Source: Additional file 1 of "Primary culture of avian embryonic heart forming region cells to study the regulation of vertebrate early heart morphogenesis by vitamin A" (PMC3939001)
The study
The authors dissect the heart forming region from early chicken embryos (Ross308), grow it as explants or as dissociated cells in DMEM with 10% serum or in Endo-Grow endothelial medium, and test how added retinoic acid affects gene expression.

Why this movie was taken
It is part of the basic description of the explant cultures, before the retinoic acid tests. The legend of Figure 1B, which cites this file, describes an explant from a 4–5 somite embryo after one day in Endo-Grow medium at 37°C; that the movie shows this same explant is likely but not stated. No added retinoic acid is mentioned. It was filmed through a microscope with a video camera; no fluorescent marker or stain is mentioned. There is one panel, with no labels, clock or scale bar in the frames shown. The first and last frames show different views, so the field or magnification may change during the movie. Frame interval and scale are not given; about half of the frames are repeats.

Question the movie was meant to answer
Does any part of the cultured tissue move, and if so where and in what pattern over time?

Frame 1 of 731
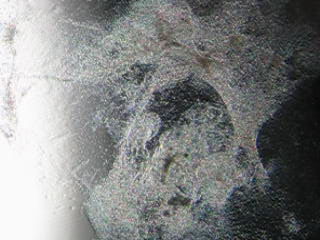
The system is a piece of chick heart forming region, probably the 4–5 somite explant after a day in Endo-Grow medium. At that stage in the embryo, paired sheets of precardiac mesoderm lie against the endoderm, which supplies cardiogenic signals, and the heart tube has not yet finished fusing or begun to beat. Known from intact embryos, these cells then assemble sarcomeres and couple electrically; spontaneous action potentials have been recorded in chick at about 7 somites (cited in PMC5059139), and beating starts around stages 9–10 (PMC5715694). The movie tests whether explanted tissue reaches that state without the rest of the embryo, giving a baseline before retinoic acid is added.

Here the explant holds together as a thick, opaque, granular sheet, the graininess perhaps partly yolk-laden cells, although image noise adds to it. Within it, the tissue forms a smooth, arched rim around a darker recess and a rounded lobe, which could be a fold or cavity; without markers I cannot call it myocardium. Along one flank, fine elongated profiles and small round bodies lie outside the dense mass, probably cells that have spread onto the dish, plus loose or dead cells. A single frame cannot show beating. If cardiomyocytes are active, a coherent patch should shorten and relax repeatedly at the same place, whereas drift would shift everything together.

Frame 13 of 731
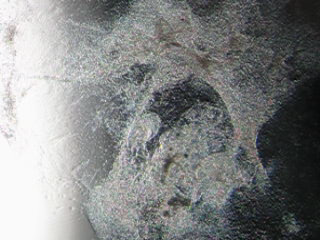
The explant shows no contraction I can resolve over this interval. The arched rim, the recess beneath it and the rounded lobe keep their positions and outlines, and the spread cells and loose bodies along the flank stay put too, so there is neither local shortening nor whole-tissue drift. The lobe and the recess edge look crisper partway through, but without displacement this is better read as the video image settling than as tissue tensing.

This stillness does not rule out cardiomyocytes. If the movie plays at ordinary video speed, which is not stated, these frames span only about half a second. Newly active chick myocardium is known to beat slowly and often irregularly, so the tissue could be resting between calcium transients. Equally, this region may be non-contractile endoderm or mesenchyme, or its cells may not yet have working sarcomeres. A longer stretch is needed to separate these.

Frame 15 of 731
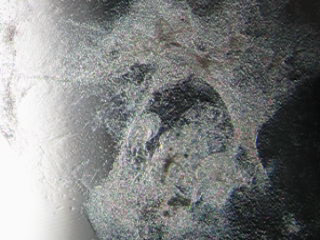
The explant is still at rest, with no patch shortening or relaxing. The arched rim, lobe and recess keep their outlines, and the small bodies beside the dense mass hold their places against its edge. The flank looks darker and more detailed, but its structures have not shifted, so this is a change in the video image rather than tissue thickening, cell spreading or a contraction pulling on the margin.

Two frames add little to the resting stretch already seen. They cannot separate a pause between beats from tissue that does not contract.

The clearer view weakens one earlier reading: several of the fine profiles along the flank are very straight and cross at sharp angles, so some may be scratches on the dish or fibres rather than spread cells. If so, they would be useful fixed landmarks for telling a local beat from drift.

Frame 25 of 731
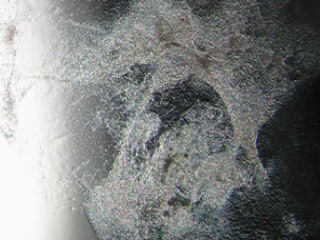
The explant beats here. The low, smooth-edged mound below the arch, a rounded dome of tissue, suddenly shortens: its roof sinks by roughly a tenth of the dome's width and is back in place within about eight frames, near a third of a second at ordinary playback speed. The bridge and the flank landmarks stay fixed, so this is neither drift nor dish movement. The granular sheet between the dome and the arched rim is drawn slightly toward the dome and returns with it, as passive tissue attached to a contracting wall would be.

Two other places move on their own. A small pale patch in the sheet outside the arch shifts in step with the dome, and the folds inside the lobe beside the recess begin to slide about four frames after the dome and are still displaced at the end. Tissue lying between these places does not carry the movement across, so dome, patch and lobe probably each contain contracting cardiomyocytes. Their close timing suggests that an electrical signal links them, although nothing here reports voltage or calcium.

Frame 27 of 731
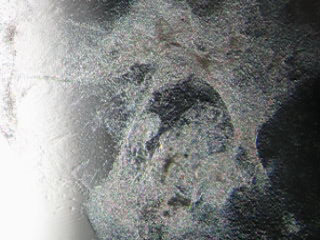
The lobe is relaxing over these two frames: its inner folds slide back most of the way toward the positions they held before the beat. The dome below the arch is already at rest, and the bridge, the recess and the flank landmarks do not move, so the return belongs to the lobe alone.

The lobe thus started after the dome and finishes after it, which is what a contraction passed from one piece of tissue to the other would look like. Two contracting places with separate pacemakers could also give this order once by chance, so repeated beats are needed. As the folds return, cardiomyocytes in the lobe are probably clearing calcium from the cytoplasm and letting their cross-bridges release, though the film shows only the mechanical result.

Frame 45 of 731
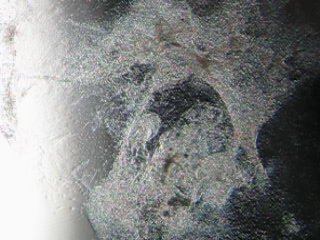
The explant finishes its beat and goes quiet. The lobe's folds settle back into their original positions within the first couple of frames, and from then on no part shortens: the dome below the arch, the pale patch outside it, the bridge and the flank landmarks all hold their places. The full recovery of shape means the movement was reversible, as expected of a heartbeat and not of tissue tearing, sliding or collapsing.

The long stillness that follows is diastole, the resting interval between beats. At ordinary playback speed it has lasted well over half a second already, several times longer than the contraction itself, so this young tissue spends most of its time relaxed. Presumably its pacemaking cells are slowly depolarising toward the next discharge, though no electrical signal is recorded.

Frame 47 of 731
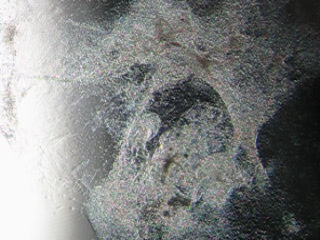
The explant remains at rest over these two frames, with no patch shortening or relaxing. The small bodies and straight, crossing profiles beside the dense mass keep their spacing from each other and from its margin, so the tissue is neither tugging on that edge nor drifting. Inside the mass, the dome, the arched rim, the lobe's free edge and the dark spots also hold their places. The flank's slight change in brightness, without displacement, is image fluctuation rather than cells spreading or thickening.

This adds only a moment to the pause after the first beat, during which the cardiomyocytes are probably between calcium transients. The flank landmarks' stability, during the beat as well as now, shows that the force of contraction is not felt at this edge of the explant.

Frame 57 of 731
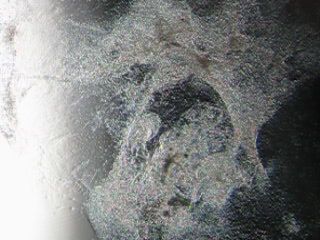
The explant remains at rest, with no patch shortening or relaxing. The narrow bridge of tissue between the arched rim and the smooth-edged dark area on its far side keeps its width and the curvature of both edges, and the dark spots and the dome beneath the arch hold their distances from it. The bridge held equally still while the dome beat beside it, so its steadiness says little about whether neighbouring tissue is active: it is probably well anchored, or lies outside the path along which the dome pulls. Only the fine grain flickers, without displacement.

At ordinary playback speed the rest since the first beat has now lasted about one second. The pause fits slowly firing, newly active myocardium, in which long relaxed intervals separate brief contractions.

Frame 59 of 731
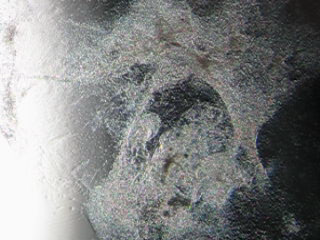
The explant stays at rest over these two frames, with no patch shortening or relaxing. The dome, the lobe, the cleft beside it and the dark pits at its base keep their shapes and spacing. The dense mass also keeps its distance from the straight profiles and small bodies along the flank, so the tissue neither pulls on this margin nor drifts. Only the fine grain changes, without any edge moving.

This adds almost nothing to the length of the pause. Because dome and lobe have both already twitched, the stillness is best read as cardiomyocytes waiting between beats and not as a lack of contractile cells.

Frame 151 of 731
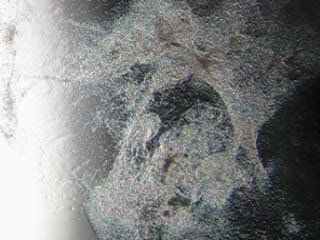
The explant beats a second time, and the order of its parts is clearer. After a long rest the dome's roof sinks again by nearly a tenth of the dome's width and recovers within about eight frames. Only once it has relaxed does the pale patch outside the arch twitch, and about a frame or two later the lobe's folds slide and return. The bridge and flank landmarks stay fixed, and the granular sheet beside the dome is drawn toward it and released, so the three movements are local.

The lobe starts about 12 frames after the dome, near half a second at ordinary playback speed, compared with about four frames in the first beat. Mechanical pull would arrive at once, so a delayed twitch two dome-widths away suggests a slow electrical signal travelling between patches of myocardium, or separate pacemakers loosely in step. Slow conduction is typical of the early heart tube (PMC5715694). The changing delay means the link, if there is one, is not yet reliable. The dome's two beats are 94 frames apart, three to four seconds at ordinary playback speed.

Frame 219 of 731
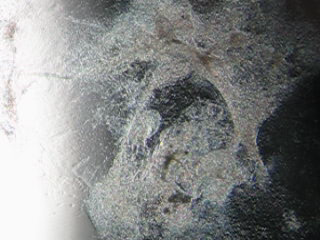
The explant beats a third time, but the beat does not reach every part. The dome's roof sinks by about the same amount as before and recovers within roughly eight frames, drawing the granular sheet toward it. About ten frames after the dome began, the pale patch outside the arch twitches and relaxes. The lobe, which followed the dome in both earlier beats, stays still.

This beat comes only 58 frames after the previous one, about two seconds at ordinary playback speed, against 94 before. The lobe's cells may not have recovered their excitability, or a weak link to them may have failed this time; a lobe with its own slower pacemaker could also look like this. Either way the dome sets the pace more often than the lobe answers.

At the very end all structures, including the marks beside the dense mass, shift together in one direction while the bridge neither bends nor narrows. That common movement is the dish or camera, not a contraction.

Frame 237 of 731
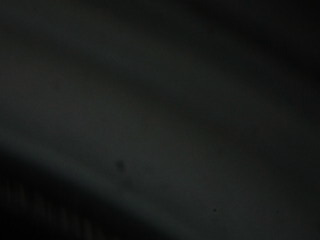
The explant's own activity cannot be followed here, because the culture is being moved under the microscope. The whole tissue smears into parallel streaks within about three frames and the field then goes completely dark for roughly half a second at ordinary playback speed. Cardiomyocytes shortening would deform one patch and let it recover; they could not sweep the entire piece out of view. By the end only dim, unfocused bands remain, and I cannot identify them as explant, spread cells or dish.

A full loss of light followed by blurred bands fits the operator turning to another objective. The small common shift just before was probably the start of this handling. The dome has been beating every two to four seconds at ordinary playback speed, so a beat may well fall in or near this gap unseen. Any further beating must be judged against new landmarks once focus returns.

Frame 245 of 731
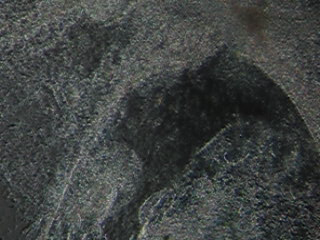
The explant is back in focus, but its activity cannot yet be judged: the dark, smeared passage gave way to a sharp view only at the very end, while the field was still being moved.

This is the same tissue as before, enlarged about two and a half times: the broad dark arch is the earlier recess, the smooth, sharply curved margin is its arched rim, and the pale rounded body on the near side is the lobe that twitched after the dome. On the other side of the dark channel lie a straight, bright-rimmed edge and a small rounded lobe, which form the border of the granular sheet. Grain continues through part of the dark arch, so it is probably thick or overlapping tissue, or a cavity seen through cells, and not a clean hole.

The dome itself now lies just outside the field. Its beats should still be detectable, because they draw the granular sheet toward it, while the lobe can be watched directly for its delayed response.

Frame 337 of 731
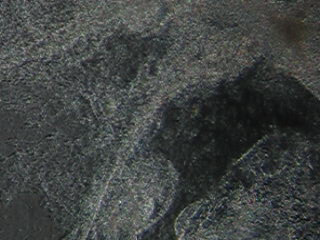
The lobe beats in this view, clearly separate from the operator's movements. In the first few frames its folds slide and settle, the tail of a twitch already under way when focus returned. The tissue then rests, and the operator shifts the field in several steps. During those shifts the granular sheet across the dark channel is briefly pulled away from the arch and springs back, which is how the hidden dome showed its beats before. About ten frames after that pull begins, with the field now still, the lobe's folds and free edge shift inward by a percent or two of its width and recover within roughly ten frames. The pale patch outside the arch twitches with it.

The sequence of dome first, then lobe and patch, repeats what was seen at lower magnification, with a similar delay of a third to half a second at ordinary playback speed. Because the arch, rim and flank do not move as the lobe twitches, the lobe probably contains its own cardiomyocytes and is not being dragged. What carries the signal across to it cannot be seen.

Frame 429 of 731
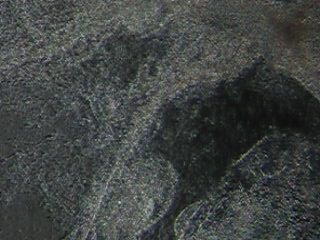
The explant beats once early in this interval, and the still field makes it plain. The granular tissue below the straight rim is pulled away from the dark channel, toward the dome hidden outside the view, and springs back within about eight frames. The movement grades off with distance: largest deep in the granular sheet, about half to two-thirds as large at the small lobe on its border, slight at the rim, and absent in the arch and flank. Such a gradient is what a passive sheet tethered to a contracting dome should show.

The pale lobe across the channel and the patch outside the arch do not respond at all. This pull follows the previous one by only about 50 frames, two seconds or slightly less at ordinary playback speed, so cells in the lobe may still have been refractory, or conduction to them failed, as appeared to happen after the other short interval.

The tissue then stays completely still to the end, more than two seconds, so long pauses remain part of its rhythm.

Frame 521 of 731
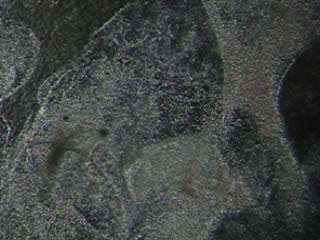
The explant beats twice in this interval. While the old field is still in view, the granular sheet is drawn toward the hidden dome and released; about eight frames after that begins the pale lobe twitches, and the patch outside the arch follows within a few frames more. This beat came after a long rest of 106 frames, and this time the lobe answered.

The operator then recentres, bringing the dome itself into view with the rim and lobe at the edge. The dome has a smooth, rounded roof when it appears. As the field settles, the roof sinks by about a tenth of the dome's width and tilts, leaving an angular shoulder beside the dark patch, within about four frames, well under a quarter of a second at ordinary playback speed. The granular sheet above it is pulled the same way by a fifth as much, so the dome is the source of the pull seen before.

Cardiomyocytes in the dome's wall have probably shortened together. The wall may enclose a fold or fluid-filled cavity, though the film cannot show its inside. The second beat follows the first by about 60 frames.

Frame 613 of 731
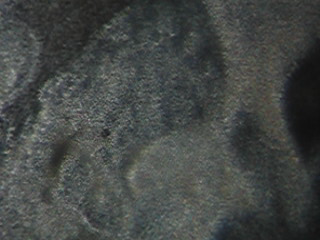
The dome relaxes, completing the contraction begun in the last stretch. Its flattened, tilted roof springs back to a smooth round arch almost entirely within about four frames, less than a fifth of a second at ordinary playback speed, with a small residue creeping back over a few frames more, while the two dark spots beside it return by a fraction of that distance. Relaxation probably follows calcium being cleared from the cytoplasm, so the cross-bridges release and the stretched wall and any fluid inside restore the shape.

The lobe at the edge of the view does not twitch after this beat. The dome had fired only about 60 frames after its previous beat, so the lobe has again failed to respond after a short interval.

The dome then rests in its rounded shape for about 70 frames or more, two to three seconds at ordinary playback speed, until the focus changes and the whole field softens, including distant margins. The roof's blurred outline at the end is a focus effect and not a contraction.

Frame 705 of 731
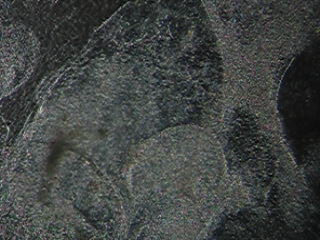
The dome beats again just as focus returns. Its roof is rounded when the outlines first sharpen, then sinks and flattens over a few frames and is round again about ten frames after it began, near a third of a second at ordinary playback speed. The focus is still changing, but a focal change alters all edges together, whereas here the dome's roof alone sinks deeply, in the same shape as its earlier contraction. About ten frames after the dome starts, the pale lobe at the edge of the view twitches and recovers, with focus nearly settled and its surroundings still.

This beat came after a long interval, about 100 frames, and the lobe responded. The order of dome then lobe therefore holds again, and long rests appear to let the signal reach the lobe. The tissue then stays relaxed for the remaining two to three seconds.

The new plane brings fine parallel lines along the outer flank into focus, while the small dark spot beside the dome blurs. The explant is therefore layered, its edge probably a thin folded sheet, and that spot lies at another depth than the dome's roof.

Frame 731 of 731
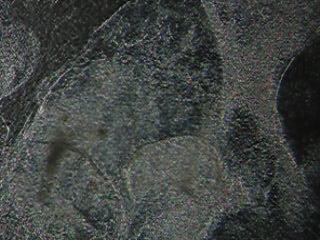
The dome contracts again, this time with dish and focus steady. It rests as a tall, rounded arch for about three-quarters of the interval. The roof then drops by about a tenth of the dome's width within four frames, roughly a seventh of a second at ordinary playback speed, leaving a lower, compact arch with the shoulder beside the dark patch drawn inward, and it holds there to the last frame. The lower shape is the contracted one, because the dome passes briefly through it and spends nearly all its time tall and round.

The granular sheet between the dome and the arched rim is drawn toward the dome by about a fifth of the roof's movement, and the dark spots and bridge by less, while the outer flank barely moves. That fading pull fits passive tissue attached to a contracting wall. Cardiomyocytes in the wall have probably shortened together after a shared calcium transient.

The beat follows the previous one by about 108 frames, three and a half to four seconds at ordinary playback speed. The lobe has not moved when the film ends, but its usual delay of about ten frames had not yet passed.

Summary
The explant is a thick, folded piece of chick heart forming region, and it beats from the start of the film. A smooth-edged dome beneath the arch flattens by about a tenth of its width and recovers within roughly eight to twelve frames, starting near frames 15, 109, 167, 515, 617 and 725 (the last is cut off by the end). While the dome was out of view, its pull on the neighbouring granular sheet shows three more beats, near 299, 349 and 455. A pale lobe across the dark channel and a small pale patch outside the arch twitch separately, usually after the dome. Between beats nothing moves. Around frames 219–245 the field was moved and enlarged about two and a half times; the same arch and lobe return, so the views join into one record. Probably cardiomyocytes in several patches have assembled working sarcomeres and are linked electrically, though no marker, voltage or calcium signal was recorded. Times in seconds assume ordinary playback speed.

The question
Yes: three parts move on their own, the dome, the lobe and the patch outside the arch. The dome leads or moves together with the patch; the lobe follows the dome by about 4 frames in the first beat and by 8–12 frames afterwards, about a third to half a second. The granular sheet between the dome and the arched rim is pulled passively toward the dome by about a fifth of the dome's movement; bridge and flank hardly move. The dome is irregular: intervals free of the blackout were about 94, 58, 50, 106, 60, 102 and 108 frames, roughly two to four seconds. The lobe did not answer the beats that came after only 50–60 frames (starting near 167, 349 and 515), but answered those after 94–106 frames (near 109, 455 and 617). The low, flattened dome is the contracted state, because the tall arch is held for nearly all the time. True rate, force and distance remain unknown, as the frame interval and scale are not given, and a beat was probably hidden in the blackout.

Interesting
1. The lobe drops beats after short intervals. Its cells may still be refractory, or the link from the dome may be too weak to carry closely spaced signals; a slower pacemaker in the lobe is also possible. Confidence is high for the pattern in these few beats and low for the cause. Slow conduction is known in the early heart tube (PMC5715694), and separate beating foci that share a rate occur in the mouse cardiac crescent (PMC5059139). Calcium imaging while pacing the dome at set intervals, then cutting the tissue between the two, would separate these.

2. The dome's intervals fall into two groups, short (50–60 frames) and long (94–108), the long nearly double the short. A pacemaker firing steadily may sometimes fail to drive the dome. Confidence is low with seven intervals. A longer recording of voltage or calcium should reveal discharges without movement.

3. The dome shortens as a unit and springs back round, so it may be a thin-walled, fluid-filled vesicle, perhaps a partial heart tube. Confidence is low, since a solid fold could look similar. Optical sections with myocardial and endocardial markers, or puncturing the dome, would test this.

